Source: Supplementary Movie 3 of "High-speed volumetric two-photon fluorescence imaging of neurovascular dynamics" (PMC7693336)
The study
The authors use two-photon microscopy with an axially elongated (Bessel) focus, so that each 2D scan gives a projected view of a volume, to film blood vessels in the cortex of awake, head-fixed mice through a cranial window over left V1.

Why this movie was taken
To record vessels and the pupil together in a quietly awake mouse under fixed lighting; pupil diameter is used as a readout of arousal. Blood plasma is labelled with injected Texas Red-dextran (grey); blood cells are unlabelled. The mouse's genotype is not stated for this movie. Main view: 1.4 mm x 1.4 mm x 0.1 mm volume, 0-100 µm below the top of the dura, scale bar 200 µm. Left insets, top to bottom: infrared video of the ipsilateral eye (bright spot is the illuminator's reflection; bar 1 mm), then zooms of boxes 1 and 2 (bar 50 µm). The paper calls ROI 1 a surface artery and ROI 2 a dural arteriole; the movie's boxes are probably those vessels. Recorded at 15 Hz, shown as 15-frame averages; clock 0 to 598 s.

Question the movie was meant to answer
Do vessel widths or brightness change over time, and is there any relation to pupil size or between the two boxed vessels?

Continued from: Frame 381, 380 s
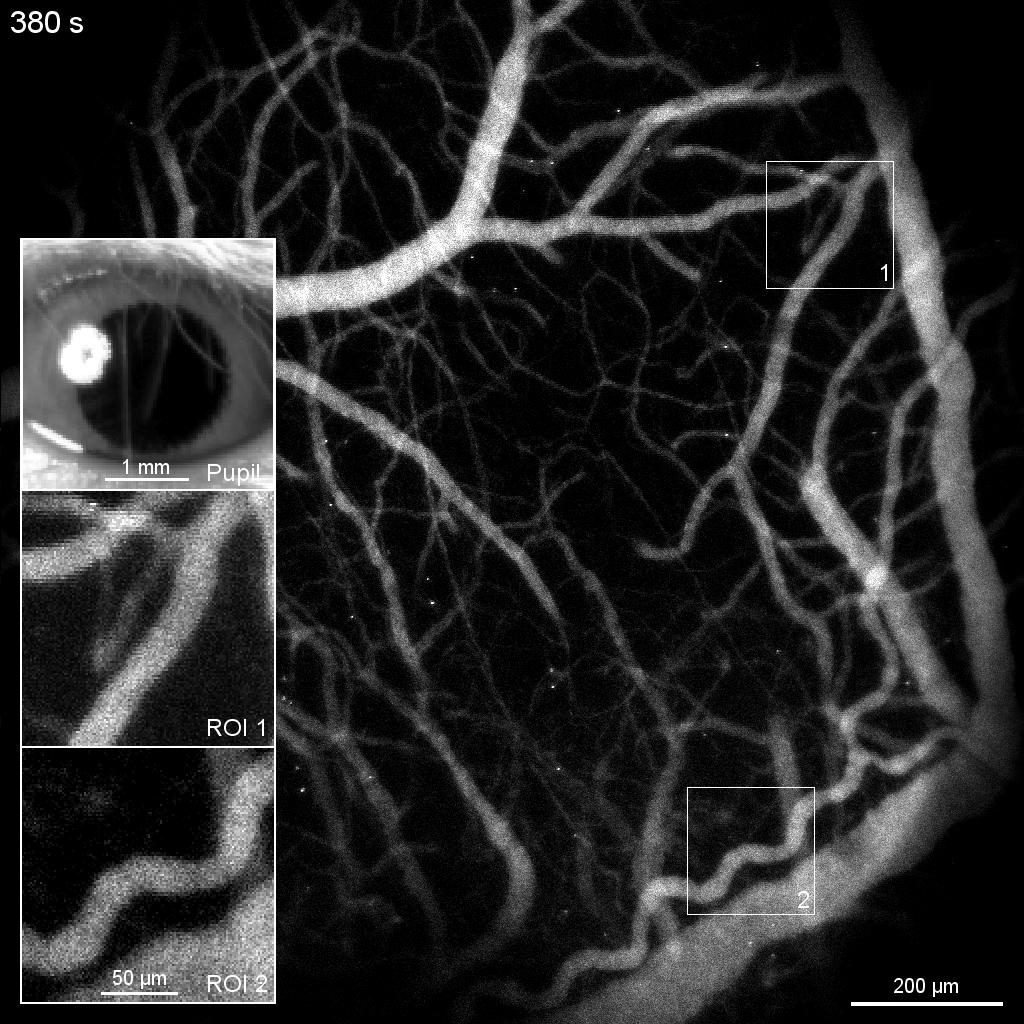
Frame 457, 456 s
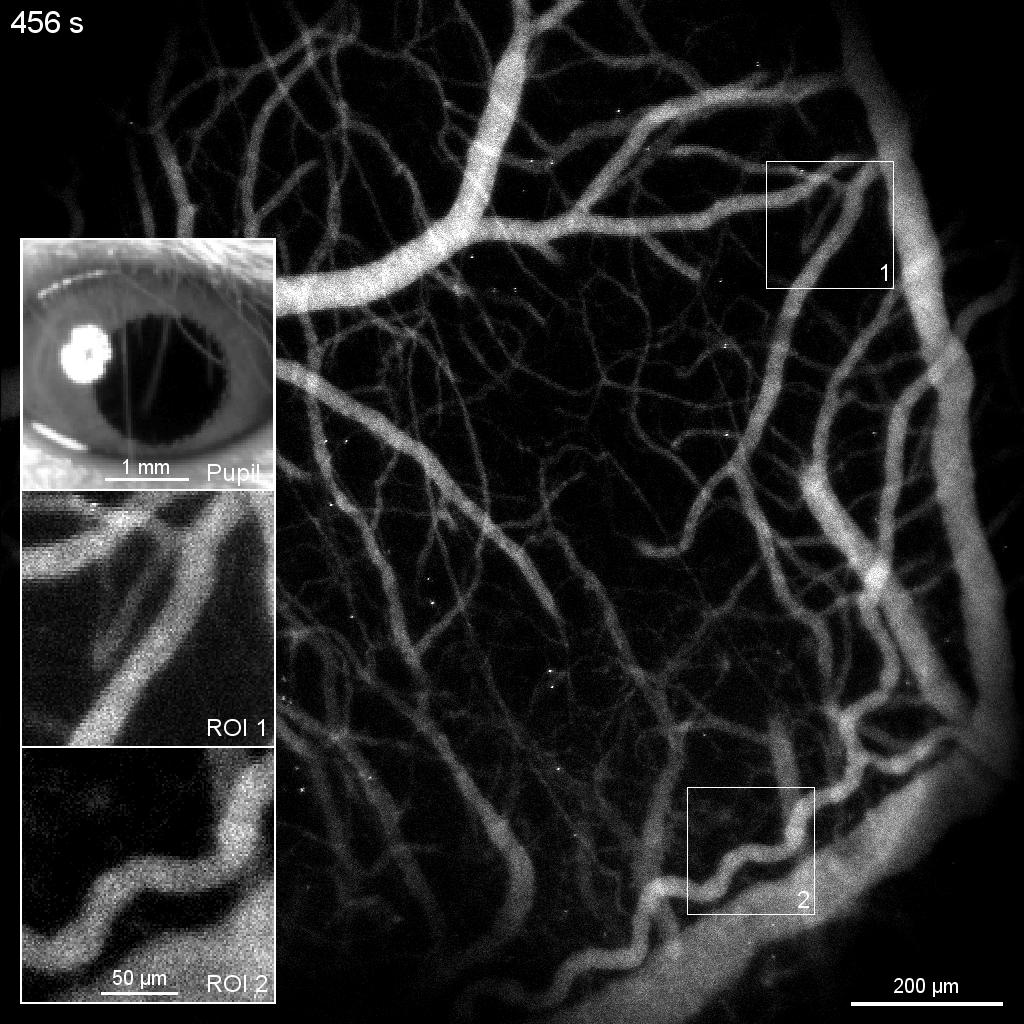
The mouse settles from the large arousal episode, then shows another in which the two arterial beds clearly move in opposite directions. The iris closes the pupil to about 1.6-1.65 mm by 390-431 s, opens it from 433 s to about 2.1 mm by 438-442 s, and has closed it to 1.6 mm by 456 s. The lids stay open throughout, so this is a true iris response. Sympathetic dilator drive with sphincter inhibition probably rose and then reversed within about 25 s.

The dural arteriole (ROI 2) relaxes fully in the quiet period, to about 24-25 µm from 402 to 432 s. It then contracts within about 7 s to 20.5 µm, a loss of about 15%, and stays there until about 454 s, some 10 s after the pupil begins to close; it is just starting to widen at 456 s. This repeats the first episode and makes smooth-muscle contraction under shared sympathetic drive more likely.

The surface artery (ROI 1) dilates from about 21 to 24.8 µm, nearly 20%, at 437-439 s and is back to 21 µm by 444 s, while the pupil is still wide. Its response comes with the opening of the pupil and is over within seconds.

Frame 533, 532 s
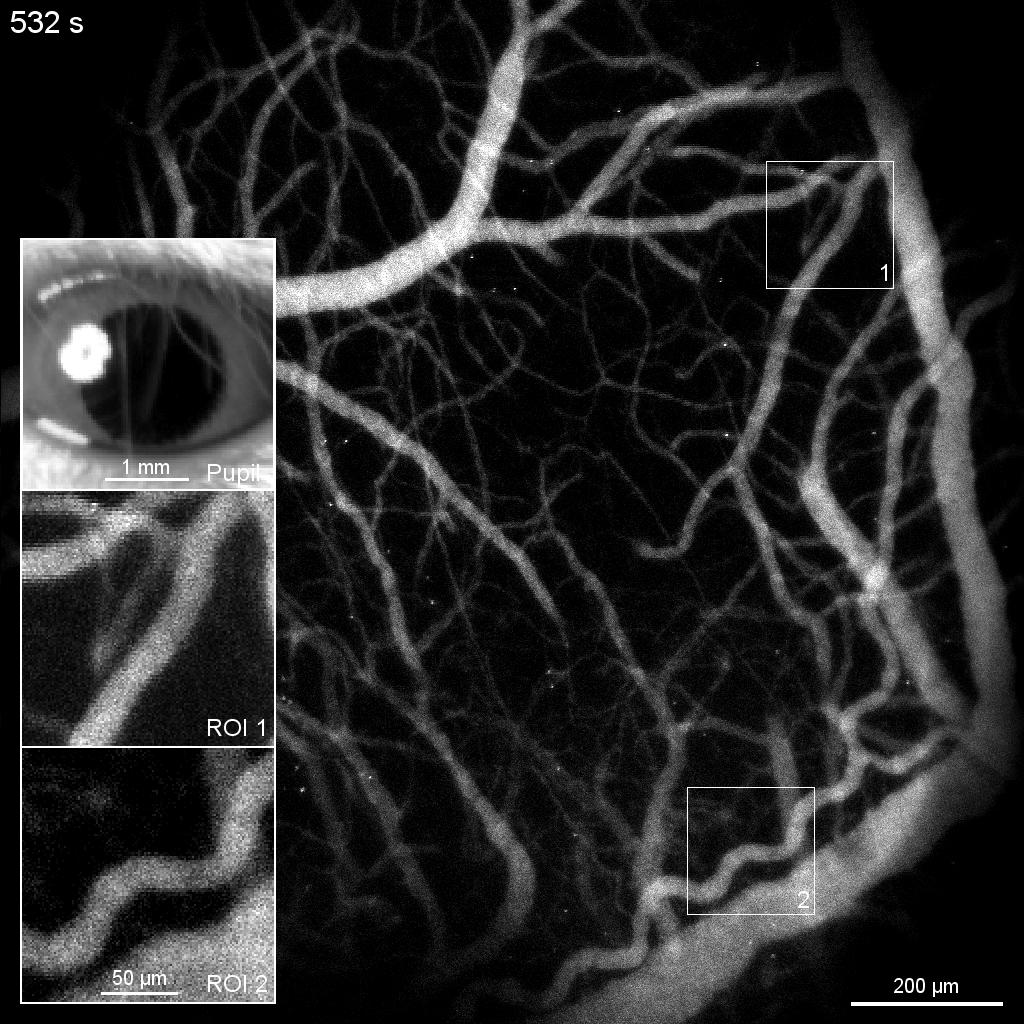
The mouse rests quietly for about 55 s, then has another large arousal episode that is already fading, and the dural arteriole shows both states. ROI 2 relaxes quickly after 456 s to about 25 µm by 465 s and averages about 24 µm, with irregular swings, while the pupil stays near 1.5-1.6 mm. It then contracts from about 24.5 µm at 511 s to 21 µm by 519-520 s and stays near 20.6 µm at 532 s, after the pupil has largely closed. A fall in sympathetic drive at rest and its return with arousal would explain both changes.

The iris opens the pupil in steps from 513 s, with several eye movements, to about 2.1 mm by 519 s. It holds it near 1.9 mm, opens it again to about 2.0 mm at 528 s, and has returned it to 1.7-1.8 mm by 532 s. The lids are wide at 519 s and the lower lid has risen slightly by 532 s, so sympathetic drive to iris and lids may have risen together before sphincter tone returned.

The surface artery (ROI 1) dilates by about a tenth, from 20.4 to 22.5 µm, at 513-519 s, lower but longer than its earlier dilations, and is near 21 µm by 528 s. The second pupil peak has no pial counterpart.

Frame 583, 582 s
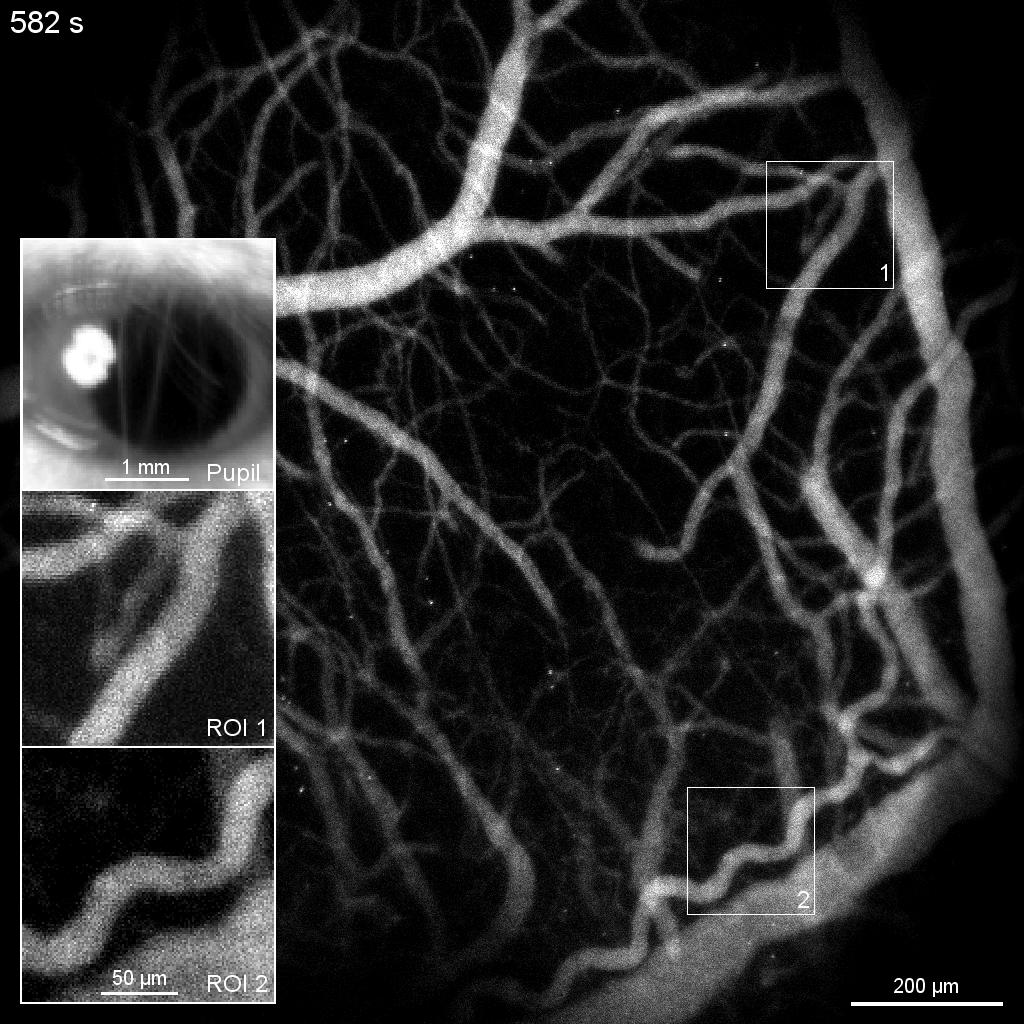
The mouse settles, rests, stirs briefly, and then starts to rouse with a blink. The iris closes the pupil to about 1.5 mm by 540 s and holds it there to 567 s. It opens it to about 1.7-1.75 mm at 569-571 s, as the eye shifts, and closes it to about 1.6 mm by 573-580 s, so this was a separate small episode. The lids then nearly close at 581 s and are reopening, still blurred, at 582 s, when the pupil behind them looks wider than before. The new widening therefore begins with the blink and without a slow build-up.

The surface artery (ROI 1) dilates with both events: to about 23 µm, 13% above rest, at 569 s, with recovery by 575 s, and again to 23.3 µm at 582 s. Brief relaxation of its smooth muscle with movement and cortical activity fits both.

The dural arteriole (ROI 2) recovers slowly through the quiet period, from about 20.6 µm at 535 s to 23 µm by 555 s and 25 µm or more at 565 s. It narrows for a few seconds in the small episode, then again to about 21 µm at 581-582 s. Its slow recovery, tens of seconds behind the pupil, resembles that after the first episode.

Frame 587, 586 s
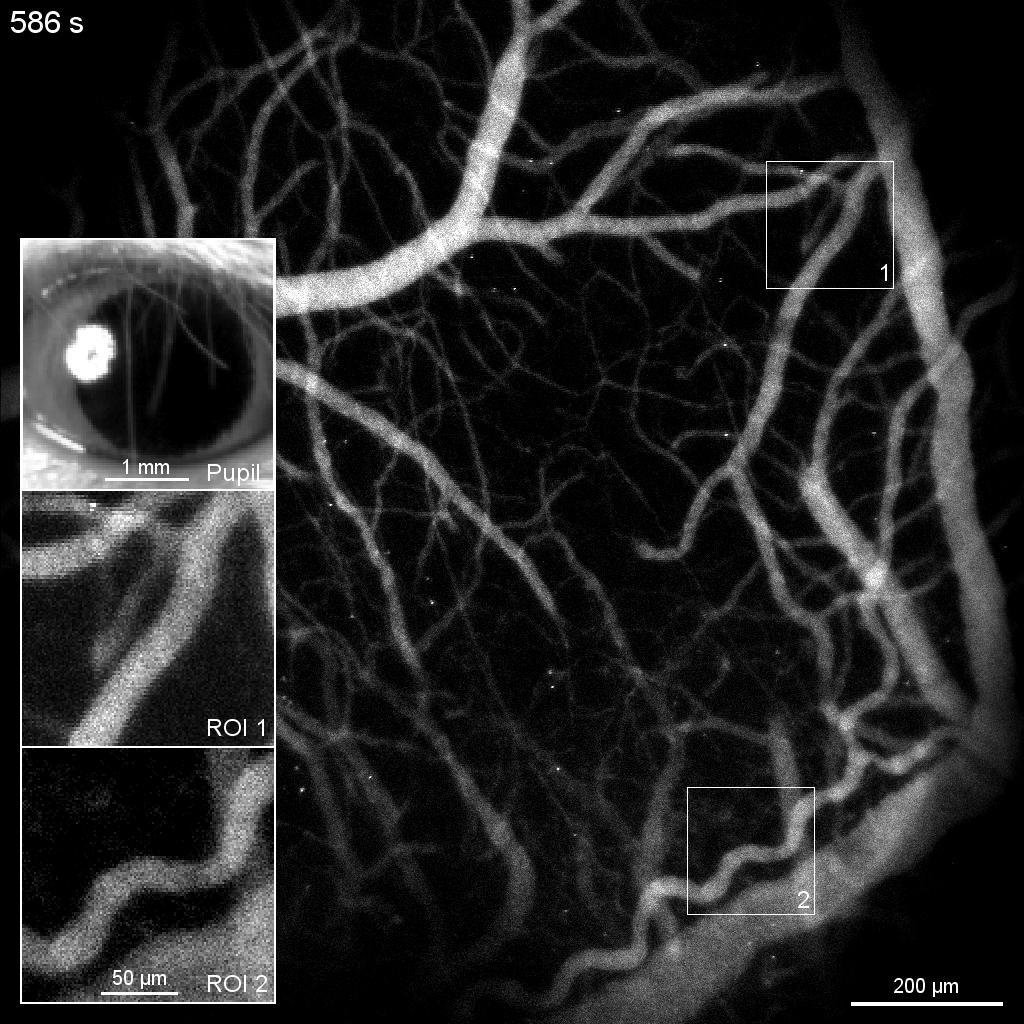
The mouse's renewed arousal breaks into a full episode within about two seconds of the blink, with the two arterial beds moving apart. The iris opens the pupil to about 1.9-2.0 mm at 583 s and about 2.15 mm by 584 s, among the widest in the recording, then holds it there through 586 s. The lids open wide over the same seconds, as in the 376 and 519 s episodes. So rapid a jump suggests that sympathetic drive to the dilator and lid smooth muscle surged while sphincter tone was withdrawn.

The surface artery (ROI 1) peaks at 24.4 µm at 583 s, about 18% above its calibre before the blink, and eases to 22.9 µm by 586 s. Its smooth muscle has relaxed at least as fast as the iris opened, which points to a neural signal and not a slow metabolic one.

The dural arteriole (ROI 2) is about 20.5 µm at 585-586 s, roughly a tenth narrower than before the blink, consistent with renewed contraction. Some deeper vessels and the broad vessel beside it fade at the same time, so the brain probably shifted, but a shift cannot by itself widen one artery and narrow the other.

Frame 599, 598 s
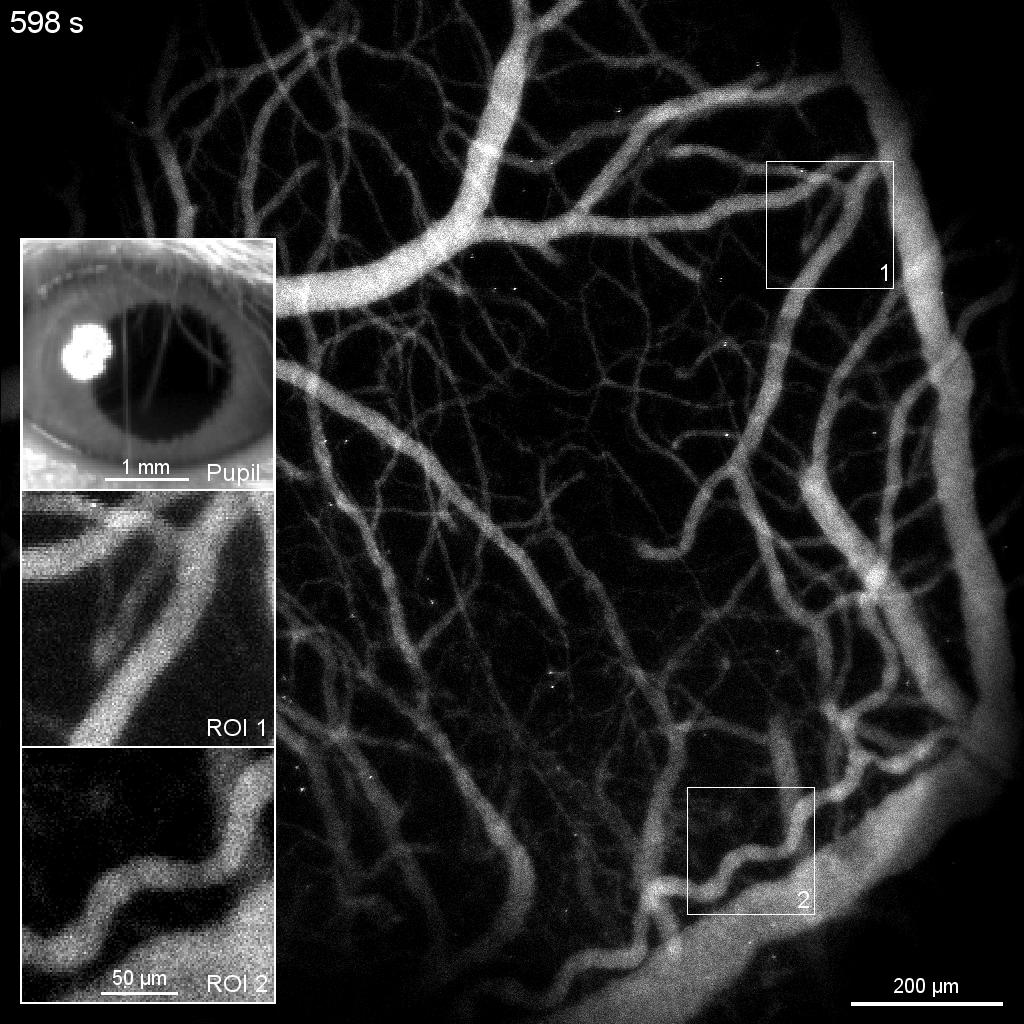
The mouse's last large arousal episode is fading as the recording ends. The iris closes the pupil from about 2.1-2.2 mm at 586 s to 1.8 mm by 589-590 s, holds it near there to 593 s, then narrows it to about 1.65-1.7 mm by 598 s. Sphincter tone probably returns as dilator drive ebbs. The lower lid rises briefly around 594 s, probably a partial blink, but the pupil was already closing.

The surface artery (ROI 1) settles from about 23 to 22 µm and stays there, some 6% wider than its usual resting calibre, so its smooth muscle has not fully regained tone. The dural arteriole (ROI 2) contracts further, to about 19.3 µm, its narrowest, and does so while the pupil is closing, so its contraction again outlasts the pupil dilation. Deeper vessels that faded by 586 s are clear again, which supports a reversible brain shift.

Over the whole recording, the surface artery repeatedly dilates by 10-20% for a few seconds as the pupil or eye starts to move. The dural arteriole narrows by about 13-17% after the larger pupil dilations and recovers over tens of seconds. The two beds therefore tend to respond oppositely, although the nerves that drive them are not visible.

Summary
Autonomic nerves set both pupil size and dural arterial tone in this awake mouse, while cortical activity can relax pial arteries. The iris constricts the pupil from 2 mm or more to about 1.8 mm in the first second, possibly a light reflex, then to about 1.5 mm by 27-36 s. Repeated dilations follow, probably arousal episodes: near 83 s, then around 153-172, 270-274, 298-304, 364-379, 437-444, 515-530 and 583-587 s, with smaller ones between. Most fade within seconds to tens of seconds.

The surface artery (ROI 1) rests at about 20-21 µm and dilates by 10-20% for a few seconds around 3, 39, 72, 153, 165, 197, 271, 299, 376, 438, 516, 569 and 583 s. Its branches widen with it, while large pial veins change by only a few percent. The dural arteriole (ROI 2) varies more slowly between about 19 and 25 µm. It narrows by 13-17% around 153, 438, 515 and 583 s, stays narrow after the pupil closes and recovers over tens of seconds. Contraction of its smooth muscle, probably under sympathetic drive, is the likely cause.

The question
The movie answers it well for width. Both boxed vessels change, and both are related to the pupil. The surface artery widens with pupil dilation (correlation about 0.6, with no lag or a lead of about 1 s). The dural arteriole narrows (about -0.5, lagging by 3-5 s). Each exceeds what shifting one trace against the other gives by chance. The vessels are weakly anticorrelated (about -0.3), because the artery's response lasts seconds and the arteriole's tens of seconds. The opposition is not fixed: both widen near 198 s, and the dural arteriole hardly responds at 72 or 376 s.

Plasma brightness rises and falls with width in both vessels, as expected when a projected view collects more or less plasma. Small brain movements add noise but cannot explain opposite changes in two vessels. Opposite pial and dural responses to locomotion are known in mice (PMC4181491). Correlation does not show which nerves or signals act.

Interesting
1. The surface artery marks the start of stirring more than the pupil's size. It returns to rest while the pupil stays wide (158-163 and 370 s), and it does not dilate at the pupil's 83 s or 528 s peaks. Most dilations come within a second or two of an eye or lid movement, as expected if brief movements drive cortical activity; even short whisking dilates mouse pial arteries (PMC8802326). My confidence is high for the timing and moderate for the cause. Whisker and body video with local silencing of cortical neurons would test it.

2. The eyelids open wider with several large dilations (376, 519, 583-586 s). Shared sympathetic drive to the iris and the lid's smooth muscle is possible, although skeletal lid or facial muscles could act instead. My confidence is moderate for the association and low for the mechanism. Face video with eyelid electromyography and local adrenergic block would separate these.

3. The pupil constricts fast in the opening second, yet the surface artery dilates then as it does in later arousal episodes. Light reaching the retina as imaging starts could trigger the first, and being disturbed or stimulated by it the second, which would contaminate pupil size as an arousal readout. My confidence is low, because it happens once. Repeated starts with the laser blocked, shielded or on beforehand would test it.

